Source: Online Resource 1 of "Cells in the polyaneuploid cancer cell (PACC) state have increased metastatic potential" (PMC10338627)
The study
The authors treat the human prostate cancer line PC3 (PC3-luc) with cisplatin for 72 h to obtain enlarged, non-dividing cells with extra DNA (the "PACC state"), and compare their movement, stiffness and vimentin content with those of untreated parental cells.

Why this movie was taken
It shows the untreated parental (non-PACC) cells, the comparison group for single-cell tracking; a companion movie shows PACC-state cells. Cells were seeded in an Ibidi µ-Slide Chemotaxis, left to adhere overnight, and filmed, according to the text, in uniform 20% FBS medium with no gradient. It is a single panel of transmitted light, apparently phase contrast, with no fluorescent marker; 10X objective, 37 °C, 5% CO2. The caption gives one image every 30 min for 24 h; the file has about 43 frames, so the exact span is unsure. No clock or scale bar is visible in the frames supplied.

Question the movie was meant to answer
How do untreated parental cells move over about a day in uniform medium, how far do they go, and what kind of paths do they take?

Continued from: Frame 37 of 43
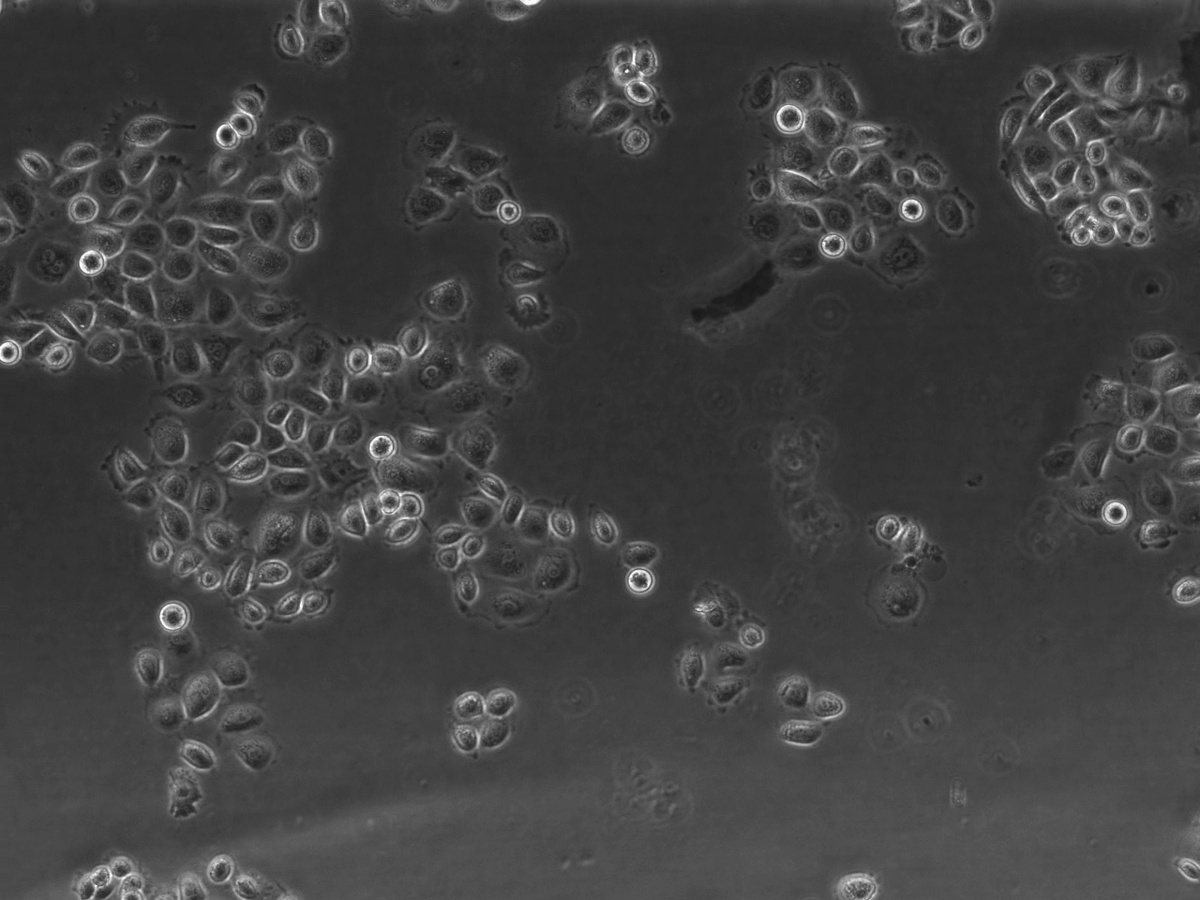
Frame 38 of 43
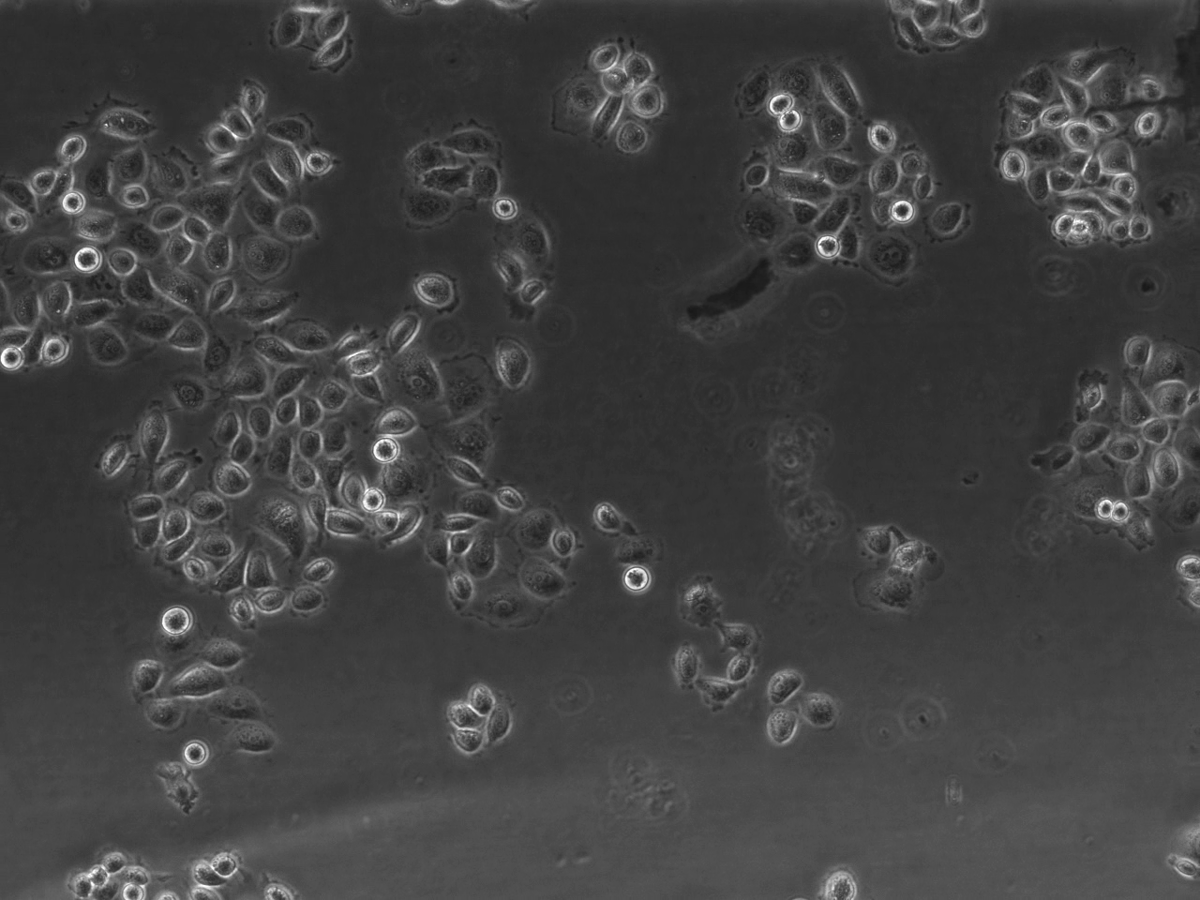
Mitotic exit and cell motility reshape the same islands again, but the gains in position are short-lived. One of the lobed island's three spheres is now two round daughters, as is the round cell low in the far-right island, so both had rounded for mitosis. The upper-left rim daughters have already elongated and dimmed, probably as focal adhesions re-form. The round cells above the rim cluster, on the lower-left island and in the trio are still undivided, keeping mitotic delay likely for them.

The polarised rim cell has lost its thin extension and shifted back along the sheet, so the polarity I described was transient. At the colony's left margin, one cell draws outward, with short fibres between it and its former neighbours, probably stretched or retracted contacts.

The four-cell group tightens and leaves its round neighbour outside, while the separated pair below regroups with the broad flat cell. In uniform serum, nothing visible stabilises one direction.

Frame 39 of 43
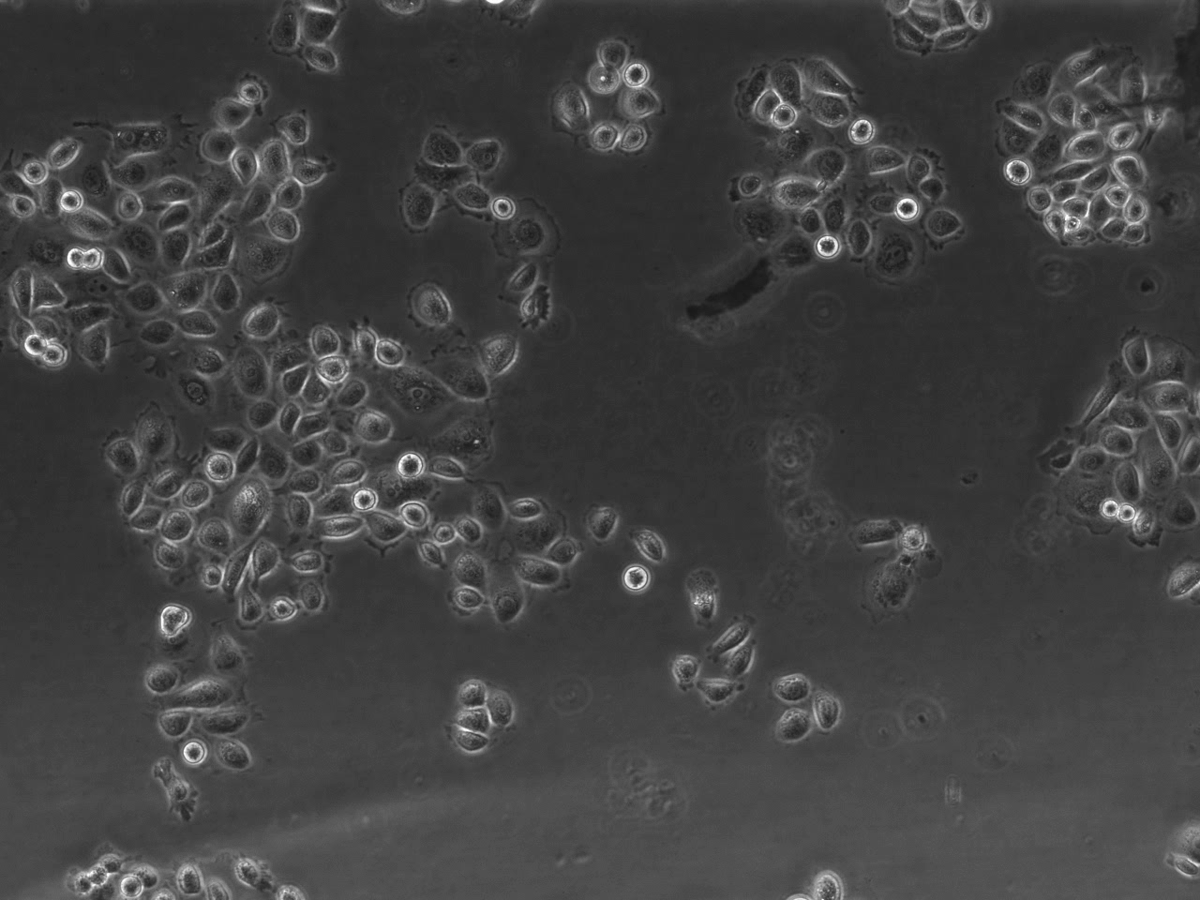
Mitotic delay now appears to end abnormally in a second cell. The large round cell at the upper end of the lower-left island, round since about frame 31, changes within one frame from a sphere to a body with about three lobes. Like the three-way split on the upper-right island, this suggests a multipolar division, which extra centrosomes or polyploidy could cause, though blebbing before death is possible. In the upper-left sheet, a large sphere instead becomes a symmetrical dumbbell, so normal cytokinesis proceeds alongside it. The trio's round cell and the one above the rim cluster still have not split; the latter is displaced slightly, probably by neighbours.

Crawling cells again undo recent moves. The four-cell group loosens and reaches its round neighbour, and the cell that left the colony's left margin settles back beside its neighbour. Between the upper-left sheet and the colony, cells draw back and leave short fibres, probably retraction fibres, thinning that bridge. The small upper island opens into a ring without dispersing.

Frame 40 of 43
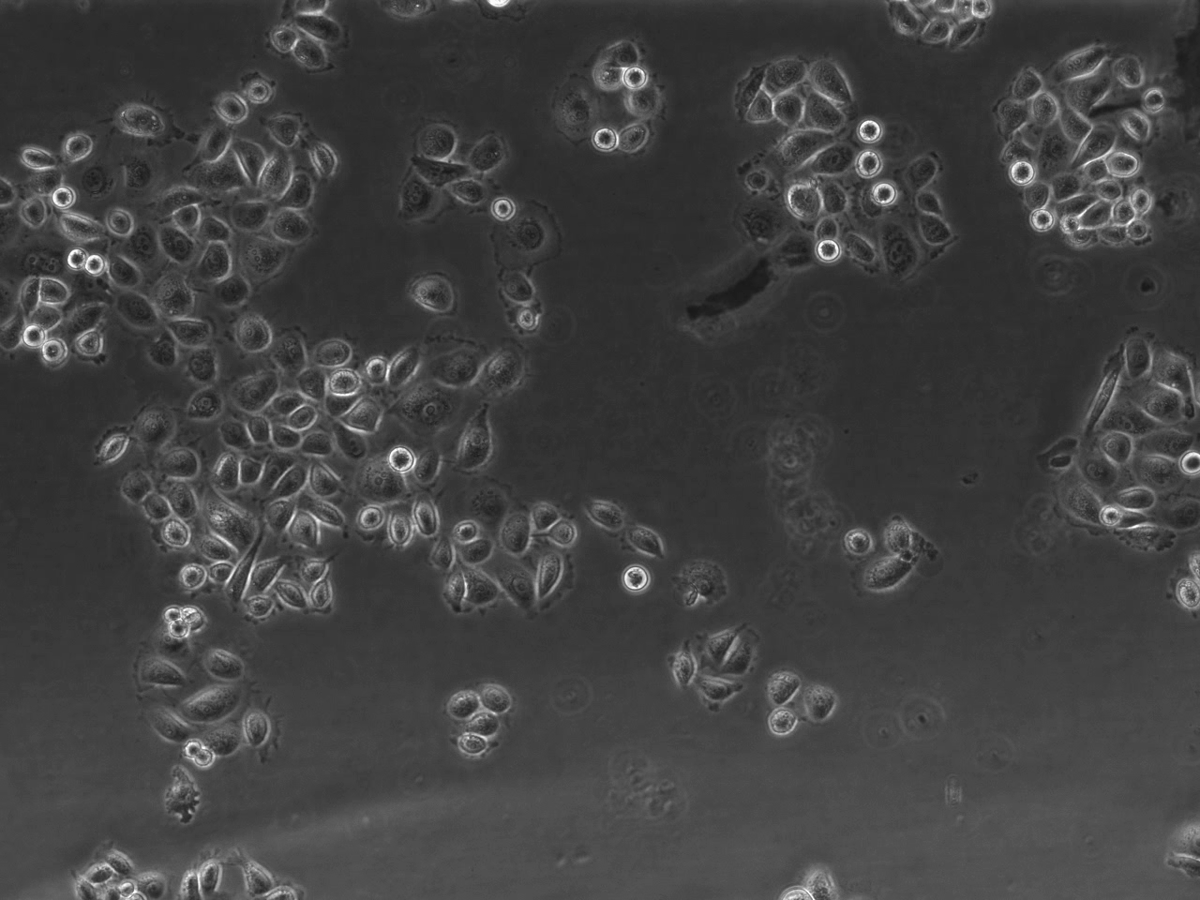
The abnormal mitosis goes further: the three-lobed cell atop the lower-left island is now a tight clover of at least three small round bodies. This strengthens the multipolar-division reading, although fragmentation during death can look similar until the bodies spread or shrink. At the same island's lower end, another round cell splits into a pair, while the upper-left dumbbell becomes two equal daughters, so ordinary divisions continue. The round cells in the trio and above the rim cluster remain undivided, after about 3.5 h and 7.5 h; the longer they wait, the likelier a stalled mitosis.

The nearly solitary cell beside the trio fans out into a crescent, its lamella spread on the side away from the chain it has left and its granular body behind. It has moved about one cell diameter that way since frame 36, so a cell with few contacts can hold a direction. At the colony's left margin, the returned cell narrows and moves outward again. In the small upper island one ring cell becomes a sphere, probably entering mitosis, while the left-hand cell flattens. For cells held in islands, these reversals keep favouring low persistence.

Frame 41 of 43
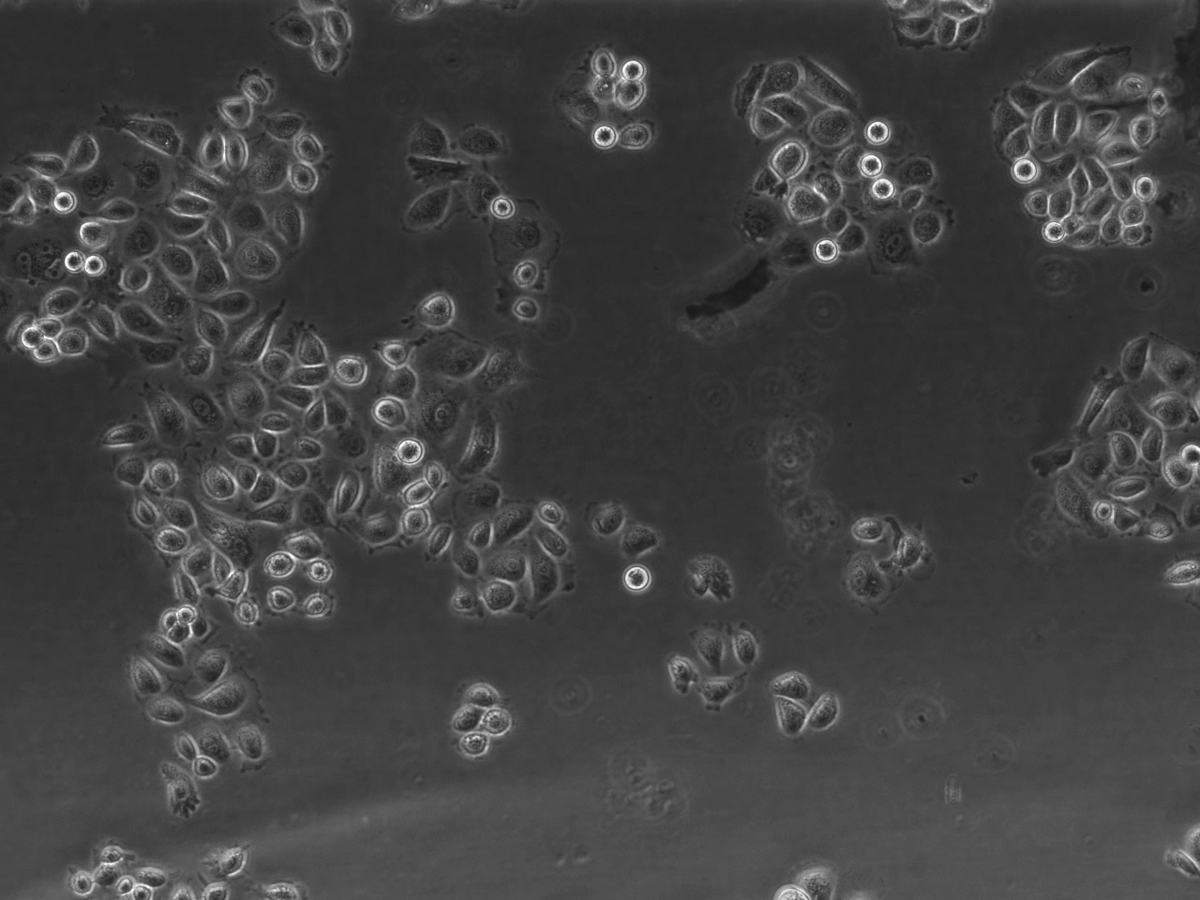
Contraction breaks up one stretch of the colony's edge while another reaches the lower-left island. Along the lower margin, the spindle and its stretched neighbours are gone within one frame, leaving four compact, partly rounded cells outside a new gap. Myosin tension probably overcame weak contacts; mitotic entry could contribute, but no split is clear. Beside them, colony cells draw down to the clover, nearly closing the space to that island.

The clover's bodies, three or four of them, dim but stay clustered, so early respreading is possible and their fate is unsettled. At the island's lower end, the new daughters flatten and separate, a normal exit from mitosis. The round cells in the trio and above the rim cluster remain undivided, extending their probable delay.

In two separate three-cell groups farther right, a round cell elongates without visible daughters, again showing reversible rounding. The fan-shaped cell beside the trio narrows into a one-sided form, with its lamella still in front and short fibres behind, and takes another short step in the same direction, so its spreading does serve travel.

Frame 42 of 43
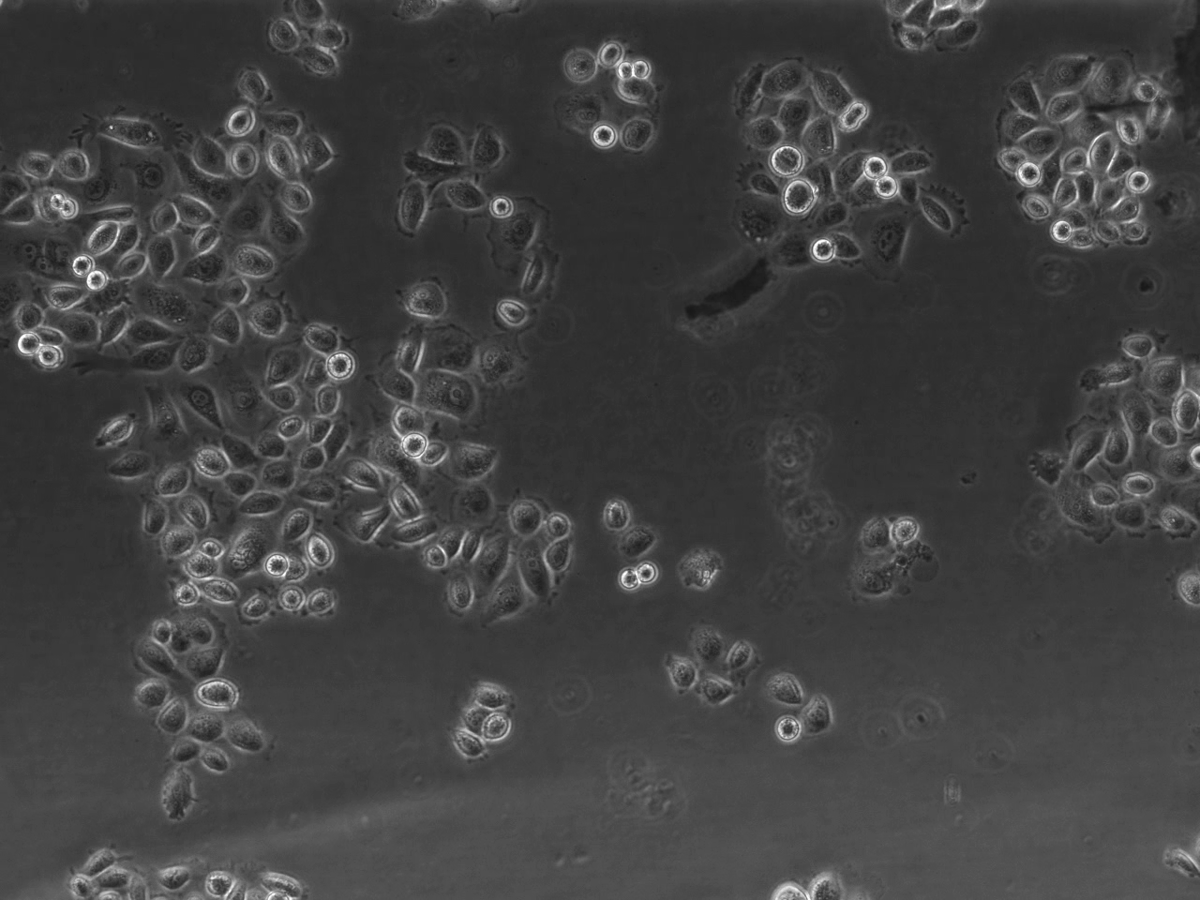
One of the two long-delayed mitoses now ends in an ordinary division: the trio's round cell, apparently rounded since about frame 33, becomes two equal bright daughters. At the stated interval that is roughly 4 to 5 h, so my suspicion of a stalled mitosis was wrong for this cell; a slow spindle checkpoint is a likely cause. The round cell above the rim cluster still has not split. It can be followed back to about frame 25, so it has been round for some 8.5 h, and mitotic arrest or lasting loss of adhesion is now likely.

The lower-left clover has lost its compact bright bodies, and flatter cells occupy the site. This favours respreading after abnormal division over death, though I cannot count the daughters with certainty. Round cells in the small upper island and upper-left sheet also split, while two large lobed-island cells newly become spheres and probably enter mitosis.

At the colony's lower margin, the compact cells partly respread and neighbours narrow the gap, so that break was mostly temporary. The fan-shaped cell beside the trio keeps to its line, about one cell diameter in the last 1.5 h, while the islands themselves stay in place.

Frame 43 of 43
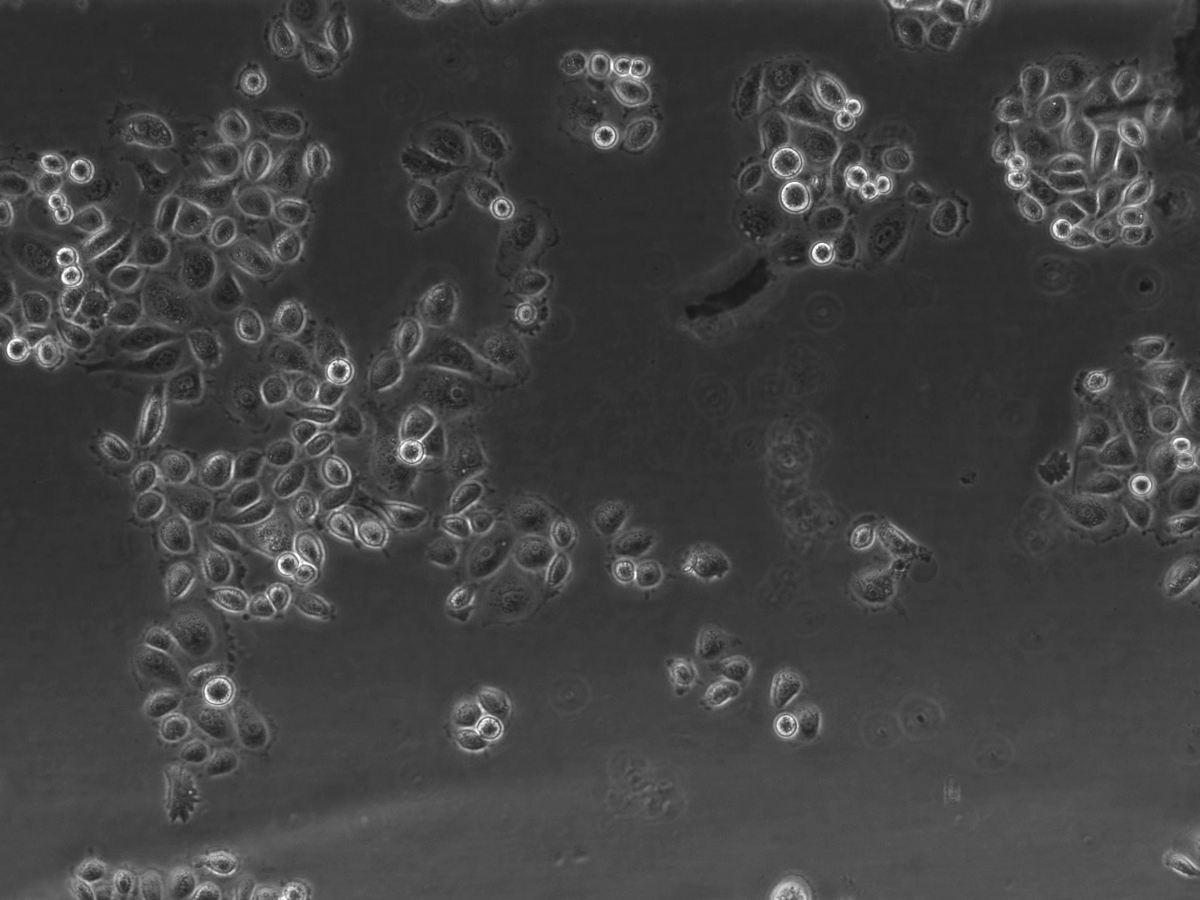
The parental cells end the recording as they spent it, cycling and reshaping within islands that have hardly travelled. The trio's new daughters have already dimmed and flattened beside their neighbours, so even that slow mitosis had a quick exit. In the lobed island an elongated bright cell becomes two daughters, but its two large spheres remain undivided, as do the bright round cells on the colony's right flank; one of these has now been round for about 9 h. A far-right cell also splits, and an oval cell on the lower-left island becomes a sphere, probably entering mitosis.

Between the upper-left sheet and the colony, flat bridging cells contract, leaving a spindle and a gap, probably as tension beat weak contacts. Flat cells still occupy the clover's site, so survival remains likelier than death. The collapsed spindle cell is now clearly larger than after its collapse, spread and serrated along one end, so it has slowly respread rather than died.

Overall, most visible paths are short, reversing and interrupted by division, although the fan-shaped cell moved steadily at the end. Tracking would be needed for speeds, and adhesion to neighbours probably masks part of each cell's intrinsic motility.

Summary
PC3 cells move by balancing protrusion and myosin contraction against their hold on neighbours and substrate; mitosis repeatedly interrupts that cycle. Times assume 30 min per frame. At 0 h they form compact islands with continuous borders. By about 3 h (frame 7), rim cells ruffle and a pair leaves the central colony, but by 13 h (frame 27) it lies clustered against the rim again. By 10.5 h (frame 22) many cells have rounder outlines and jagged free margins, so the islands look looser yet stay in place. Divisions recur from about 5.5 h (frame 12) to the end: most cells ball up, split and respread beside their sisters. Growth, spreading and short moves bring the colony into contact with the upper-left sheet by about 4 h (frame 9), the broad-lamella island by 5.5 h (frame 12) and the round island below centre by about 16.5 h (frame 34), though contraction reopens some links. At 21 h (frame 43) there are clearly more cells, covering roughly a quarter more area, but the islands measured have shifted by less than about one cell diameter. Serum probably sustains both cycling and ruffling.

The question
The movie answers this partly. Parental cells are motile, but their visible paths are short, often reversing and interrupted by division, usually ending within a few cell diameters of the start. The escaping pair (frames 7 to 27) and the rim cell that polarises and shifts back (frames 37 to 38) show low persistence. A counterexample is the nearly solitary fan-shaped cell near the trio, which keeps one direction for about one and a half cell diameters in 3.5 h (frames 36 to 43), lamella ahead; a cell freed of neighbours may persist better. Speeds and persistence need tracking of many cells, and 30 min spacing blurs identities. Because most cells touch neighbours, intrinsic single-cell motility is not isolated. In the companion movie the PACC-state cells are large and mostly separate, so the two conditions differ in cell contact as well as state.

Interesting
First, two cells seem to divide three ways. On the upper-right island a cell round for about 4 h becomes three bodies (frames 31 to 32); atop the lower-left island another, also round for about 4 h, shows three lobes (frame 39), then a clover (frame 40), and flatter cells occupy the site by frame 42. This suggests multipolar division, perhaps feeding spontaneous polyploidy; confidence is moderate, since death-related blebbing looks similar at first. A small-upper-island cell that collapses and blebs from frame 31, then becomes a pale sphere, probably shows real death for comparison. Labelled histones and centrosomes, filmed every few minutes, would test it.

Second, time spent round varies: some cells split within about 1.5 h, the trio's cell stays round for roughly 4.5 h (frames 33 to 42) and then divides, and one cell on the colony's right flank stays round for about 9 h (frames 25 to 43) without dividing. Others respread undivided. Variable checkpoint delay is likely for the trio's cell, arrest or lasting de-adhesion for the flank cell, and mitotic slippage or simple de-adhesion possible for those that respread. A cyclin B reporter plus chromatin label would separate them.

Third, islands loosen between frames 1 and 22, and contacts often break within an hour. Parental PC3 cells in another laboratory were mostly N-cadherin positive, lacked the actin linker α-catenin and kept no stable contacts in 2D (PMC3554680), so weak junction anchoring may contribute here; high serum might also raise contractility. Confidence is low to moderate, because sublines differ and focus can alter borders in phase contrast. Junction imaging across serum doses, with myosin inhibition, would test this.

